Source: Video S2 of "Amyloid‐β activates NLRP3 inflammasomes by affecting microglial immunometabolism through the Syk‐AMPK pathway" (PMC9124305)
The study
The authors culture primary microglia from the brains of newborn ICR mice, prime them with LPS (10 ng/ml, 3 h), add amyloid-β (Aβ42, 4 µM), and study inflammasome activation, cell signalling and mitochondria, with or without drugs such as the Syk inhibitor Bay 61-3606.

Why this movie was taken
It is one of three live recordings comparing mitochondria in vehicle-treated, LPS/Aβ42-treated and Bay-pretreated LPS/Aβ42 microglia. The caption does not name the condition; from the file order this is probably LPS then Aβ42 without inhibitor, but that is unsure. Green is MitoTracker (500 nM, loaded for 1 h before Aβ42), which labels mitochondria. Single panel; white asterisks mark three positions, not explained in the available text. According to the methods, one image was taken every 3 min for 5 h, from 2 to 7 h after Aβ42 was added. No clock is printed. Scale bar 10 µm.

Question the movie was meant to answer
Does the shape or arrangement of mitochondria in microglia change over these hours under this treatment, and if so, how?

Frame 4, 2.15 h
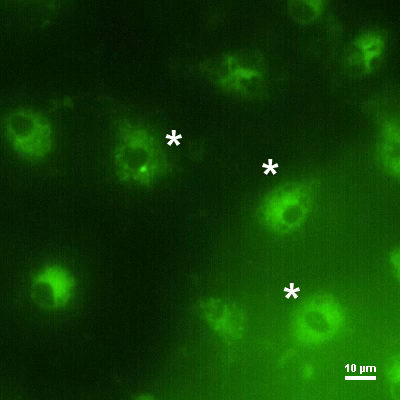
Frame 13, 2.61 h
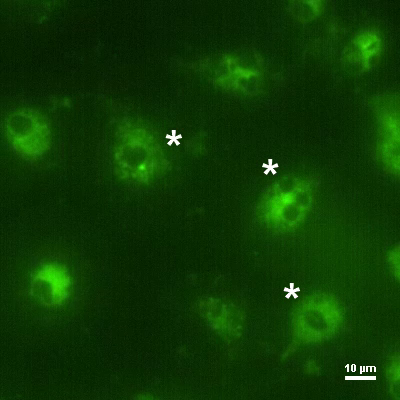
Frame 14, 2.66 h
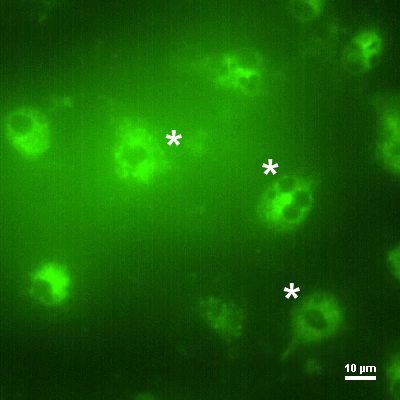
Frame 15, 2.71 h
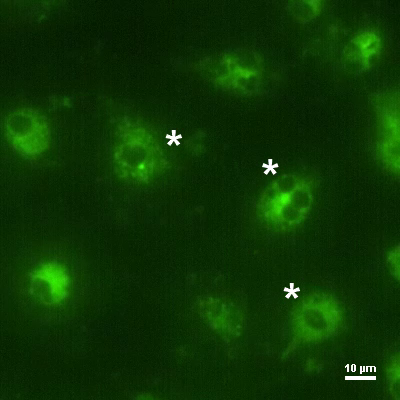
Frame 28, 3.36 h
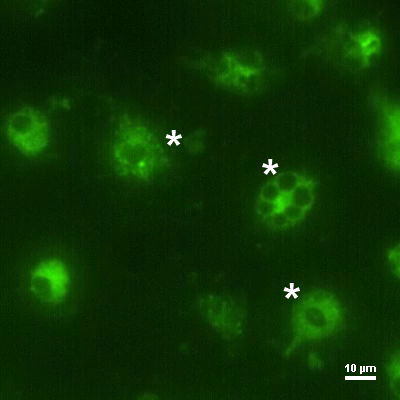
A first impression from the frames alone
Vacuole-like spaces open abruptly at one end of a single microglia and spread around the cell into a rosette. Seen: no clear extra spaces at 2.56 h; two rounded MitoTracker-free spaces beside the nucleus at 2.61 h; enlargement by 2.71 h; further spaces below and then on the left; about six by 3.11-3.16 h. The first ones occupy the side where the cell tapered at 2.00-2.56 h. Neighbours in the same medium show no comparable rosette. Derived by geometry: six spheres about 4 µm wide need roughly 300 µm² of membrane and 200 µm³ of volume, gathered in about half an hour with no obvious matching growth of the cell outline. Inference: a threshold event (macropinocytic burst at a ruffling edge, endolysosomal swelling after PIKfyve or ion-transport failure, or osmotic swelling of a compartment) that starts locally and propagates. The one-frame onset and the spatial order are what make it worth pursuing.

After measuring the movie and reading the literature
One microglia fills with round spaces in half-hour
In one of about nine brain immune cells in a movie probably showing amyloid treatment, about five round spaces free of mitochondrial dye appear one after another around the probable nucleus within roughly 30 minutes and last for hours; what they are, and whether amyloid causes them, is untested.

What cannot be settled comes first: there is no z-stack, membrane, lysosome, fluid or DNA label, and the treatment of this movie is inferred. The compartment, its trigger and any link to amyloid are untested.

What is seen is one cell of about nine in Video S2, and none in Videos S1 and S3, which hold only a few cells each. Around its probable nucleus, round spaces that exclude the mitochondrial dye deepen in order: top and right at frame 13, upper left by 15, bottom at 17, left at about 20-24. Rimmed basins, nucleus included, rise from one to five or six. At onset only this cell changes; five neighbours and field sharpness do not. Near-duplicate frames make the local clock uncertain by a frame or two. The spaces persist for hours.

Do they arise from something already there? For two of five, perhaps. The earlier mean image has its strongest dark spots within 1-3 pixels of the first two spaces. A position test gives a joint p of 0.006, but sites were chosen afterwards, and upper left, bottom and left show no precursor individually. An older rim test was mixed.

Are they only coming into focus? Uniform blurring of later frames does not reproduce the earlier cell, with R2 at most 0.926 against about 0.99 for ordinary neighbouring frames. Yet the cell's outer edge sharpens as its nuclear edge softens, which a change of height in this one cell could produce. Growth of the right space while the nuclear basin shrinks, near-constant dye and ordered onset favour true swelling, at about 55%; a height change remains at about 25%.

The kind of behaviour is known. PIKfyve-inhibited cells vacuolate quickly by vesicle gathering; fresh macrophage macropinosomes usually shrink within 15 minutes, unlike these; and Abeta is linked to lysosome swelling in a microglial line. What is left as new is the timing in a single primary microglia.

The paper marks this cell and calls the movie fragmentation. Its Figure S2 shows one uncommented oval mitochondria-free space at 3 h with LPS+Abeta, but the later time points there, and Figures 3d and S3, show genuine fragments without vacuoles. Bead uptake falls under LPS+Abeta42 in Figure 5u. So this is a well-observed single event, not a challenge to the fission result. Counting vacuolated cells blind per treatment, with dextran and a lysosome marker, would decide it.

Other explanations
1) Pre-existing spaces revealed as this cell flattened, tilted or rose, about 25%. For: opposite changes of outer and nuclear edge sharpness, faint early spots. Against: uniform blur fits poorly, neighbours keep focus, spaces open in sequence and enlarge. A true tilt was not testable in one plane.
2) Macropinocytic burst whose vacuoles fail to shrink, about 15%. For: starts on the tapered side; 3 of 5 sites lack precursors. Against: no inward travel or ruffle seen at 3 min sampling; macrophage macropinosomes normally shrink to 20% of volume in 15 min; bead uptake, a different route, is reduced under LPS+Abeta42 in Fig 5u.
3) Dye, light or pre-lytic osmotic stress alone, about 5%. For: only one cell, later dimming. Against: two other dye-loaded movies show none; this cell stays for over 4 h.
4) Mitochondrial fragmentation alone does not make round dye-free spaces; may co-occur.
5) Splice or compression noise: excluded for the event, not for exact timing.

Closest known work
Nearest opened: PMC10803372 (passages; abstract): p38 inhibitors hitting PIKfyve cause rapid, reversible vacuolation, with small acidic vesicles around larger translucent vacuoles. Same: quick multi-vacuole swelling. Differs: drug, not microglia with Abeta.
PMC9203271 (passages): macrophage macropinosomes shrink to 20% volume in 15 min. Same: large vacuoles in a related cell. Differs: fluid tracer, M-CSF, fast resolution.
PMC12539536 (passages): Abeta oligomers and lysosome swelling in BV2 microglia by lysotracker volume. Same: Abeta, microglia, swelling. Differs: cell line; no live rosette in passages read.
PMC8005553 (searched, no vacuole match).
Abstract only: PMC11171791 (PIKfyve-deficient zebrafish macrophages, giant vacuoles), PMC3118192 (methuosis).
Left as new: only the live, ordered timing in one primary microglia.

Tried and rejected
The eight-sector rim census missed the visible rosette, so its negatives were not used; its precursor null is reported above because it was mixed. The fill-hole census finds the rosette but misses some nuclei in S1 and S3, so absence there rests also on viewing. The first-quoted split-half value of 0.997 included the nucleus and asterisk; without them it is 0.995, and shows repeatable structure, not identity. Precursors at all five sites: rejected, only 2 of 5. Focus change as simple blur: tested, fits poorly, but edge sharpness keeps a cell-specific height change alive. Third-asterisk cell: texture changes at frames 38-40, no round spaces. Left-edge cell: nucleus only. Membrane and volume budgets not estimated from one plane. Searches cover titles and abstracts only.

